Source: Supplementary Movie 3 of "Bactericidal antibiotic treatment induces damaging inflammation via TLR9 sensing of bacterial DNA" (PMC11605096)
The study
The authors treat Gram-negative bacteria with antibiotics of different classes and compare the state of the bacteria and the responses of macrophages and mice to them.

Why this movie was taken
It is one of three live recordings (no drug, meropenem, chloramphenicol) made to follow single bacteria over time. This one shows a clinical Escherichia coli isolate (cEC1) in chloramphenicol, a drug that binds the 50S ribosomal subunit. Before filming, outer-membrane proteins were labelled once with Alexa 647 NHS-ester (red); DNA is stained with Hoechst 33342 (cyan). The bacteria lie on a chambered cover glass under a 2% methylcellulose layer containing the drug. Single panel, Leica SP8 confocal, 0 to 6 h. The file has 37 frames, which would be about 10 min apart; the methods say images were taken every 5 min, so the exact interval is unsure. No clock is printed. Scale bar 10 µm.

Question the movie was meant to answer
What happens to the number and shape of the bacteria, and to their membrane and DNA signals, over time in this drug?

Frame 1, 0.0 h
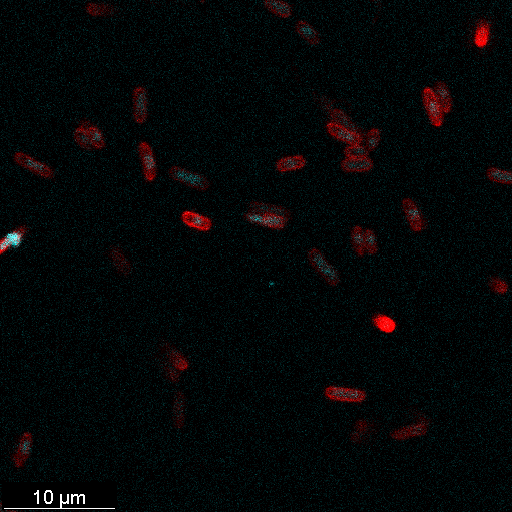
This clinical E. coli isolate is a population of rod-shaped cells, each enclosed by an inner membrane, a thin peptidoglycan wall and an outer membrane packed with proteins. Normally, ribosomes supply the proteins for elongation, chromosome replication and septation, so a rod lengthens and divides in two. Chloramphenicol blocks peptide-bond formation on the 50S subunit. From other work it is mainly bacteriostatic in E. coli, halting growth without directly breaking the wall, and it compacts the nucleoid within minutes (PMC4488752). Because the NHS-ester tagged surface proteins only once, growing cells should dilute it among their descendants, whereas arrested cells should keep it, apart from bleaching.

At the start, roughly thirty-five bacteria, counting each member of the small groups, lie singly or touching, mostly intact rods some 2.5 to 4 µm long, with no filaments or bulges. The outer-membrane label outlines many of them, and Hoechst marks a weak, diffuse nucleoid along the cell interior; efflux and the outer membrane probably limit dye entry. Some side-by-side pairs may be sisters or chance neighbours. The cells already differ: two are filled with intense protein label and show little Hoechst, so their envelopes were probably breached before labelling, and one at the field's edge has unusually bright DNA signal, perhaps from a permeable cell or exposed DNA.

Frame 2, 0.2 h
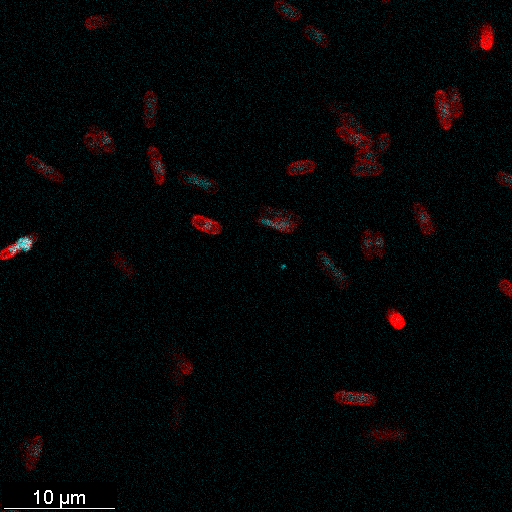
The bacteria keep their number, shape and grouping, and none divides, bulges or lyses. Most attached rods measure 1 to 5% longer after this one step. That is close to the measuring error, but it goes the same way in nearly all of them, so growth has probably slowed rather than stopped. For comparison, single rods in the untreated companion movie lengthen by about 4 to 15% over the same step. Ribosomes partly stalled by chloramphenicol would explain the difference; lag or slow growth under the methylcellulose is less likely because the untreated cells grow under a similar layer. The surface-protein outlines remain continuous and the nucleoid signal weak, so there is no sign of new envelope breaches. The two heavily labelled cells keep their label.

The whole population drifts together, while a few faint, probably loosely held cells shift separately or change focus; this is not gain or loss of bacteria. The drift brings more of the DNA-bright cell into view: its intense, irregular Hoechst mass sits toward one pole and seems to spread beyond the rod's outline, which favours released or adhering DNA over an intact nucleoid.

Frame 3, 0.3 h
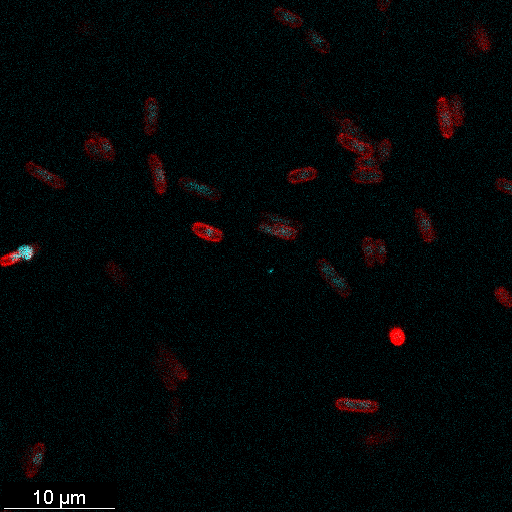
The attached rods go on lengthening slowly: after twenty minutes they measure about 2 to 7% longer than at the start, the well-focused rod near the lower edge having gone from about 3.9 to 4.1 µm, and none constricts, divides or bulges. In the untreated companion movie one rod has already become two sisters by this time. Translation is therefore probably strongly inhibited but not yet fully blocked. The surface-protein outlines stay continuous around a weak central nucleoid, so these cells seem to keep their envelopes intact, and the nucleoids have not clearly compacted further.

The other changes are in loosely held cells. One heavily labelled cell now looks nearly round, most likely because it has tipped toward end-on; it also moved farther than its neighbours, so rounding into a spheroplast is less likely. The other has dimmed sharply and blurred, which fits leaving focus better than losing label. In the DNA-bright cell, the Hoechst mass now looks like a compact ball wider than the rod, probably DNA extruded from a damaged envelope or stuck to it, seen at a new angle or condensing.

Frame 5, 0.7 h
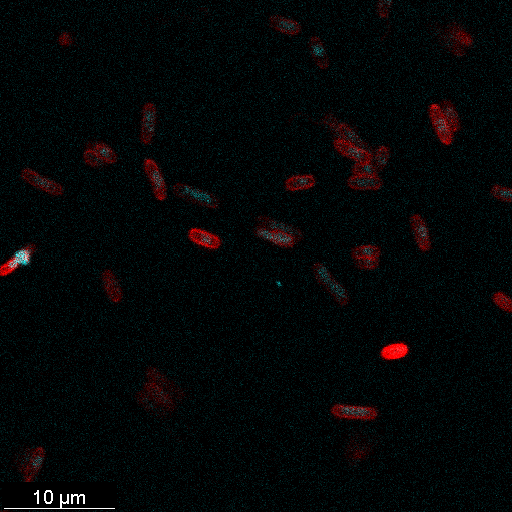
Growth is slow but real: no rod constricts, divides or bulges, yet most attached rods measure roughly 2 to 8% longer over these 20 minutes, such as the one near the lower edge, from about 4.1 to 4.2 µm. The rods lie in different directions and keep their width, so a focus shift alone is unlikely to explain a gain shared by nearly all. Since the start the typical rod has gained about 8%, whereas the small isolated rod left of the right-of-centre cluster has gained nothing. Translation is thus probably not fully blocked, or proteins already made still feed the wall. Surface-protein labelling persists around weak nucleoids, with no new sign of breached envelopes.

The heavily labelled cell that looked round has regained its rod profile, about 2.5 µm long, confirming it had tipped on end and kept its wall-supported shape. Right of centre, two side-by-side cells turn about a quarter circle together, so they probably adhere to each other more firmly than to the glass. In the DNA-bright cell, the Hoechst ball becomes irregular and lies more along the rod, weakening the condensation idea and favouring a loose or rotating DNA mass.

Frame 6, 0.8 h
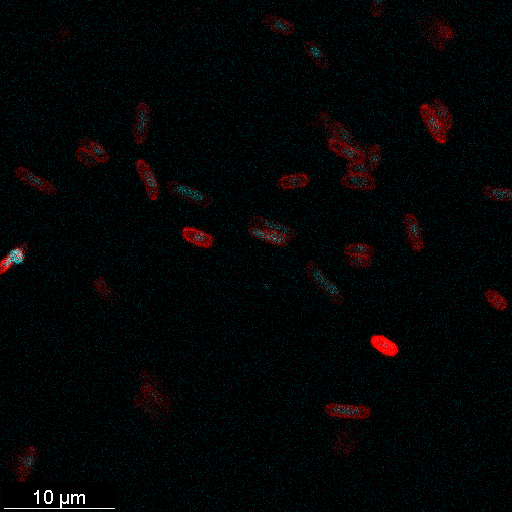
Slow elongation has not clearly stopped: over this single step most rods change by no more than measuring error, but they hold the roughly 9% gained since the start, the rod near the lower edge staying at about 4.2 to 4.3 µm. Because the gain does not reverse when focus changes, it looks like residual growth rather than error. No rod constricts or divides, whereas in the untreated companion movie divisions are well under way by this time, so a strong block of translation explains the scene better than lag. Intact outlines of surface-protein label and weak nucleoids persist, so there is still no sign of wall failure or new leakage.

The heavily labelled cell swivels by about 45 degrees but keeps its rod shape; this is probably passive motion of a poorly attached, already damaged cell. In the DNA-bright cell, the Hoechst mass looks like a compact ball again. Its back-and-forth shape change fits a loose mass turning or shifting in focus, not progressive condensation.

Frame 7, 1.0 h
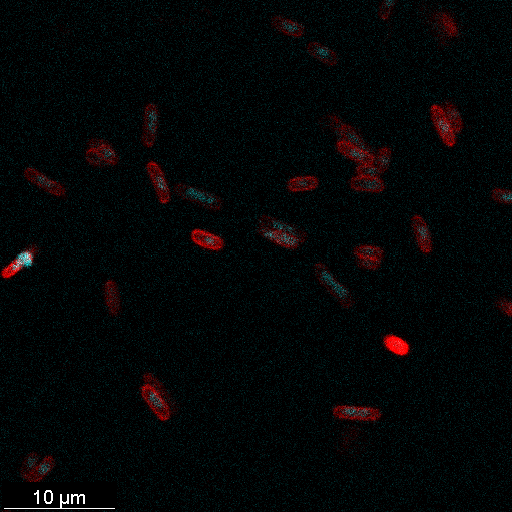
The rods elongate slowly without dividing, bulging or lysing. The rod near the lower edge now measures about 4.3 µm against 3.9 µm at the start, the isolated upright rod at upper left has gained some 15%, and the typical attached rod about 12%. Such a gain in an hour, in rods of different orientation and steady width, is residual growth rather than a focus effect. It is far slower than in the untreated companion movie, where rods gain more than that in twenty minutes and divide, which fits strongly but incompletely inhibited translation.

Near the lower left, a blurred cell sharpens into a rod with a continuous surface-protein outline and a weak nucleoid, and a wedge-shaped object resolves into two touching cells. These are probably existing bacteria settling or turning into focus, since neither shows constriction.

Drift brings the whole DNA-bright cell into view: its envelope still holds a rod shape, while the irregular Hoechst mass protrudes beside one half. This favours a local breach with escaping DNA, though DNA stuck outside remains possible.

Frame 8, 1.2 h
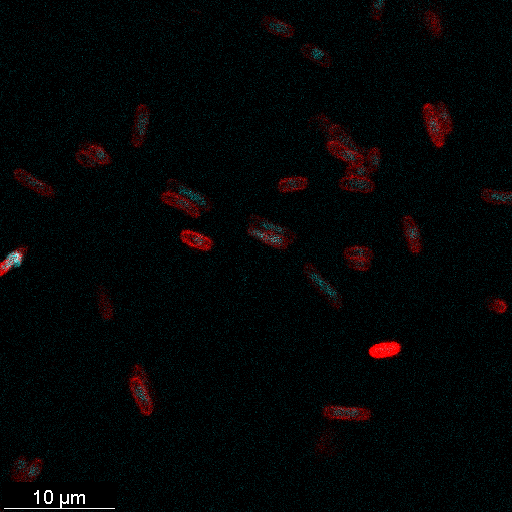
Little further growth shows over this step: the rod near the lower edge reads 4.3 to 4.4 µm, the typical attached rod keeps the 12% it had gained, and no cell constricts, divides, bulges or lyses. One step is too short to say whether elongation has ended. Surface-protein outlines remain continuous around weak nucleoids.

The clearest event is a change of contact. Left of centre, a rod that lay steeply beside the end of a neighbour with stronger Hoechst signal moves about 3.5 µm relative to the field, turns roughly 40° and comes to lie flank to flank with it. Its length stays near 4 µm, so this new pair comes from a meeting, not a division, and other side-by-side pairs need not be sisters. Passive motion of a loosely held cell, perhaps followed by surface adhesion, probably explains it.

The heavily labelled cell swivels again and appears longer, about 3 µm, most likely lying flatter rather than growing. In the DNA-bright cell, the Hoechst mass now overlaps the rod more than it protrudes, fitting further rotation.

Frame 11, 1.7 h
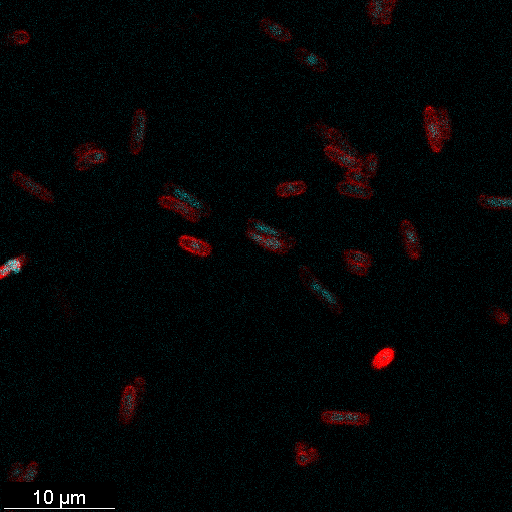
Translation seems strongly inhibited rather than fully stopped. The cells still look like intact rods without constrictions, bulges or lysis, but most attached ones are now about 10 to 25% longer than at the start: the lower-edge rod about 4.5 µm from 3.9, the isolated upright rod at upper left by a quarter, and the long central rod more, from about 4.1 to 5.6 µm. The small isolated rod left of the cluster has hardly grown. In the upright rod the total surface-protein label is unchanged while its intensity per outline falls, as expected when old envelope is spread over new surface; bleaching or focus would have lowered the total. In the lower-edge rod the Hoechst signal hints at two lobes, perhaps a partly segregated chromosome, but it is too noisy to call segregation or compaction.

Below the lower-edge rod, a blur sharpens into a cluster of three small profiles, probably bacteria seen partly end-on as they settle. Another cell enters near the upper left while two faint cells fade elsewhere, so these count changes reflect movement. The heavily labelled cell swings steeply, then shortens in profile, consistent with tilting.

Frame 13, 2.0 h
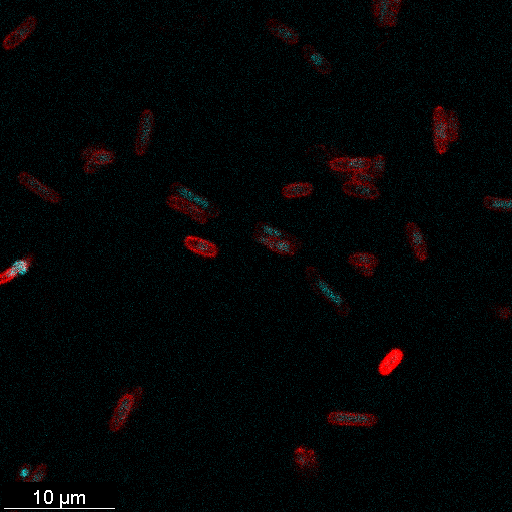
Elongation is tailing off: the rod near the lower edge stays at 4.5 to 4.6 µm, the typical attached rod adds only about 1% over these 20 minutes, and no cell constricts, divides, bulges or lyses. The drug has probably now brought translation close to a full block, or the cells have used up what could still feed the wall. Hoechst forms one continuous band in the lower-edge rod and in the long one above it, so the two lobes I noted give no support to segregating chromosomes.

The new event is in the pair at the lower-left edge: one cell gains a strong, compact Hoechst focus by 1.8 h and keeps it, while its partner stays weak. Local envelope permeabilisation letting in dye, with nucleoid compaction, could explain this; so could tipping end-on or DNA sticking to the cell. Its protein outline is too faint to decide.

Elsewhere, the upper rod in the cluster right of centre turns about 30° without lengthening, and the upper-left cell settles into a full rod profile. Both fit passive reorientation.

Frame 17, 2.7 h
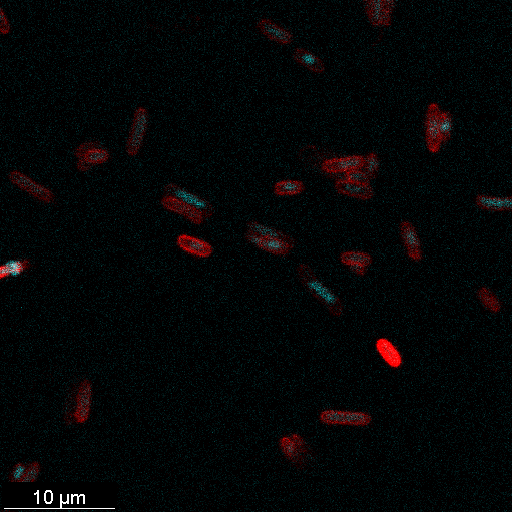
The population has reached bacteriostasis: the rod near the lower edge still measures about 4.6 µm after another 40 minutes, most other rods have also stopped lengthening, and no cell constricts, divides, bulges or lyses. This supports a translation block that leaves the wall intact, and the surface-protein outlines persist.

Hoechst now rises in single cells. In the upper-right pair, the smaller partner gains a compact focus by 2.5 h and keeps it, just as its outline sharpens, so focus may contribute. By 2.7 h the small isolated rod left of the cluster also brightens, and its profile shortens by about 5 to 7%, as leakage with loss of turgor might produce. In the lower-left pair, the earlier focus stretches into a band as the cell's outline clears, yet its signal stays well above the former level, so dye gain explains it at least as well as tipping.

In the DNA-bright cell, the mass comes to protrude more from the rod's other flank and has lost about a third of its signal since the start, fitting a loose mass that turns. The heavily labelled cell turns about 100°, a lower-left rod shifts about 3 µm with its faint companion, and the upper-left rod is leaving the field, not dying.

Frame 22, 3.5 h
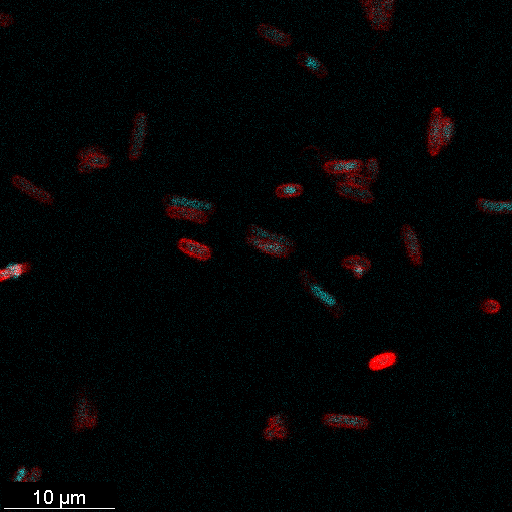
The population stays in bacteriostasis: over about 50 more minutes no cell constricts, divides, bulges or lyses, and surface-protein label still encloses the rods. The lower-edge rod holds 4.6 µm until 3.0 h, then reads about 4.3 µm from 3.2 h on. Its outline blurs and its Hoechst band strengthens at the same step, and no other rod shortens with it, so it probably shifted in focus or tilted.

The main change is dye gain in single cells. The small isolated rod left of the cluster keeps a central Hoechst focus throughout, with at least twice its early signal, in a closed outline now about 10% shorter than at 2 h. At 3.5 h the upper rod of that cluster begins to brighten too, its nucleoid signal about doubling in one step. The smaller cell of the pair right of centre gains a focus by 2.8 h and keeps it; compaction, dye entry or tilting could each explain that one. In the upper-right pair, the focus spreads into a broader patch of similar total signal.

The long central rod slowly takes up more Hoechst in a mid-cell band with DNA-poor poles, like the compact nucleoids known under chloramphenicol (PMC4488752). The left-centre pair rotates about 20° flank to flank, supporting adhesion. The right-edge rod becomes round again, probably tipping upright.

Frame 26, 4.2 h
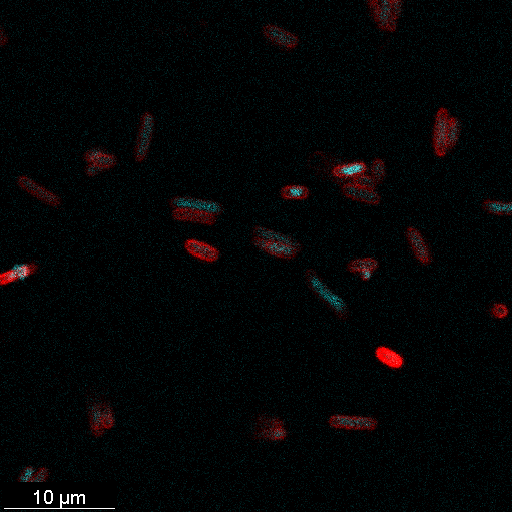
The population stays in bacteriostasis, but single bacteria change state while most neighbours do not. The upper rod of the cluster right of centre, already brightening at 3.5 h, completes a more than threefold Hoechst rise by 3.7 h; the signal is tightest at 3.8 h, then spreads within the cell at an unchanged total. Its surface-protein outline stays closed, yet its profile shortens by roughly 15%. Dye entry through a leaky envelope, with nucleoid compaction and perhaps turgor loss, would explain all three; tilting could shorten it too, but accounts less well for such a rise. The small isolated rod to its left behaves alike but more slowly. In the loose group beside the lower-edge rod, one member also turns Hoechst-bright from 3.7 to 4.0 h before tilting out of focus, so it cannot be followed.

The Hoechst-bright rod of the two near the top disappears between 3.7 and 3.8 h without debris, so detachment seems likelier than lysis.

In the long central rod, the Hoechst band lengthens by about 1 µm while its peak falls and the cell stays near 5.7 µm, so the nucleoid probably relaxes from its compact state, unless the cell levels in the focal plane. The lower-edge rod stays near 4.3 µm, and no cell divides or bulges.

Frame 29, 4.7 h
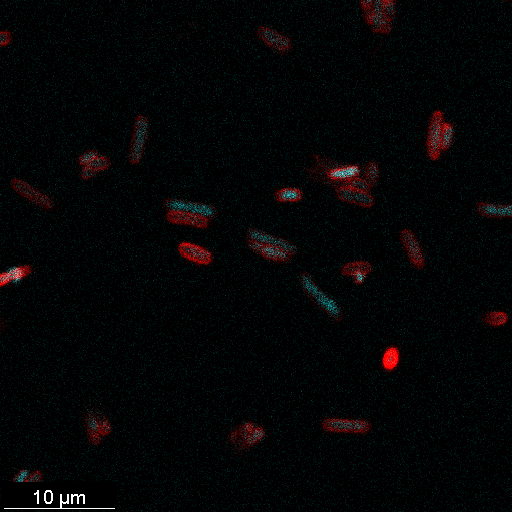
The population remains in bacteriostasis: after another 30 minutes the lower-edge rod still measures about 4.4 µm, and no cell clearly constricts, divides, bulges or lyses. The permeabilisation candidate at the top of the cluster right of centre keeps its strong Hoechst signal, closed surface-protein outline and shortened profile of about 3 µm. An hour of persistence favours a lasting change, probably dye entry, over brief tilting, and the cell has neither burst nor lost its DNA. The faint protein-labelled haze beside it could be an unfocused neighbour or shed envelope.

The small isolated rod to its left looks like a second case: its total Hoechst signal is now about three to four times the early level, the focus widens to fill more of the cell, and the closed outline has shortened from about 2.9 to 2.6 µm. A widening band with a higher total fits dye entering and binding throughout better than reorientation, which would only redistribute the signal.

Loosely held cells keep moving passively: the right-edge cell lies down again, the heavily labelled cell repeatedly shortens and lengthens as it tilts, and the lower group shifts about 1.5 µm. In the DNA-bright cell, the protruding mass still overlaps the rod and keeps fading; bleaching or dye loss could cause this, so it does not show that DNA leaves.

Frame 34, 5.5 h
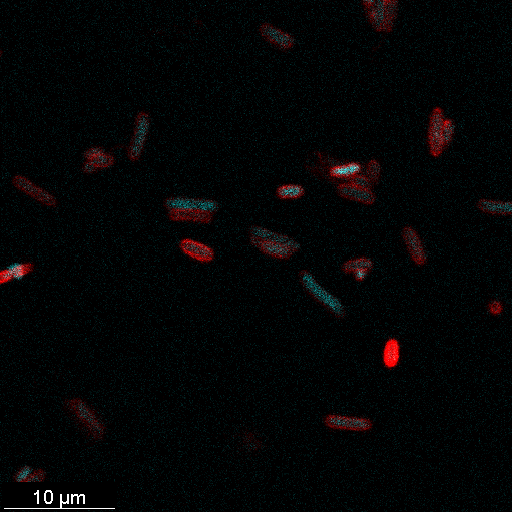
The population remains in bacteriostasis after about 50 more minutes: the lower-edge rod still measures about 4.4 µm, the left-centre pair keeps its length, and no cell clearly constricts, divides, bulges or bursts. Surface-protein label still outlines the focused rods, as expected when no growth dilutes it among daughters.

The permeabilisation candidate keeps its strong Hoechst signal and closed outline at about 2.9 µm. Now nearly two hours old, its state looks stable: dye probably entered and bound the DNA, while the wall kept the cell and chromosome together. The small isolated rod beside it also stays short and rich in Hoechst signal. Most other rods in the cluster stay weak, so such marked gains remain a minority event. In the long central rod the Hoechst band keeps spreading toward the poles at constant cell length.

Below the centre, the small group fades stepwise between 4.8 and 5.5 h without debris, more likely lifting out of focus than lysing. At the lower left, the compact group opens into one rod of roughly 4.5 to 5 µm by 5.3 h, probably a tilted cell lying down, with its companion hidden or detached. The right-edge cell tips upright again.

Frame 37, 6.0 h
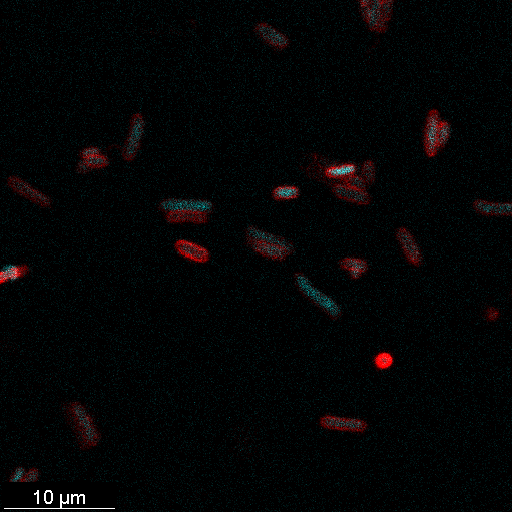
The population ends the recording in bacteriostasis: the lower-edge rod still measures about 4.4 µm, and no cell divides, filaments, bulges or bursts. Over six hours chloramphenicol has left the bacteria as intact rods whose surface-protein label is retained, consistent with blocked translation without wall failure. Whether they could regrow would need drug washout; arrest alone does not show viability.

The permeabilisation candidate remains closed and rich in Hoechst signal at about 2.9 µm. The small isolated rod to its left ends with about four times its early Hoechst signal in a closed outline of about 2.5 µm, so it has probably leaked too, more slowly. The focus in the lower member of the small pair right of centre is weaker in this last frame, but it has flickered by as much before, so one frame does not separate reorientation from dye entry.

The heavily labelled cell turns, shortens and becomes a disc about 1.5 µm wide by 6.0 h. Its earlier recovery from a round profile makes end-on tipping likelier than spheroplast formation.

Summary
*E. coli* elongates and divides only while its ribosomes keep supplying envelope and division proteins. Chloramphenicol blocks the 50S subunit, so growth should stop while the existing wall remains. That fits the movie, but growth did not stop at once. Attached rods in different orientations lengthened from the first frames, by about 15% (most 10–25%) at 1.7 h, then slowed and plateaued by roughly 2 to 3 h. The lower-edge rod went from about 3.9 to 4.5 µm and the long central rod from about 4.1 to above 5.5 µm. Their widths held and, in the steadiest rods, the total surface label was constant while its density fell, so this is growth rather than focus or bleaching. The small isolated rod left of the cluster did not grow.

I saw no clear division, bulge or burst. Surface-protein outlines persisted. Between 1.8 and 4.0 h a few bacteria gained Hoechst abruptly, most clearly the upper cluster rod (3.5–3.7 h) and the small isolated rod (from 2.7 h), probably from envelope leakage. A heavily labelled cell was probably damaged before filming. Pairing, turning and most disappearances fit loosely held bacteria moving or leaving focus.

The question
The movie answers this largely, with its two companions. Number does not rise: roughly thirty-five bacteria at 0.0 h and slightly fewer at 6.0 h, the losses best explained by movement and focus. Untreated cells divide within about 20 minutes and form groups. Shape remains rod-like, with modest early elongation (0.0, 0.8, 1.7 h) and then little change (4.2, 6.0 h); in meropenem the same strain swells into large round bodies, so bulging would have been visible here. The membrane-protein label stays on closed outlines and thins only about as much as the cells lengthen, whereas untreated descendants dilute it. Hoechst stays weak in many cells, rises slowly in some and strongly in a few, without the widespread bright DNA seen with meropenem. The DNA protruding from one cell was there at the start. One focal plane limits counts and DNA readings, and viability was not tested.

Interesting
1. Growth slows before it stops, over roughly two hours. Drug entry through the outer membrane may be slow, the dose may leave some ribosomes working, or existing proteins may support some elongation. Fairly sure of the slowing, not of its cause; z-stacks at several doses, with a nascent-protein label, would test it.

2. Two rods gain lasting Hoechst signal, about three- to fourfold, and shorten: the clustered one by about 15%, and the small isolated one from about 2.9 to 2.5 µm. Three other cells, in the lower-left, upper-right and right-of-centre pairs, gain a focus at 1.8–2.8 h, but tilt or focus may contribute; another, in the loose lower group, is bright only from 3.7 to 4.0 h. This may be sporadic permeabilisation with turgor loss and an unbroken wall. Untreated cells also turn suddenly Hoechst-bright in their movie, so dye or illumination stress, not chloramphenicol itself, may be the cause. A membrane-impermeant DNA dye, a voltage reporter, an unilluminated control and regrowth after washout would test it.

3. In the long central rod the Hoechst band, about 2.5 µm long with DNA-poor poles until 3.5 h, spreads to about 4.2 µm by 6.0 h at constant cell length, while its total signal roughly triples over the movie. Other work reports continued condensation over shorter chloramphenicol treatments (PMC12009437). The nucleoid may relax late, as polysomes decay for example, or dye accumulation, tilt or RNA binding may mislead. Low confidence; a tagged nucleoid protein imaged in z-stacks, plus drug measurements over time, would test it.

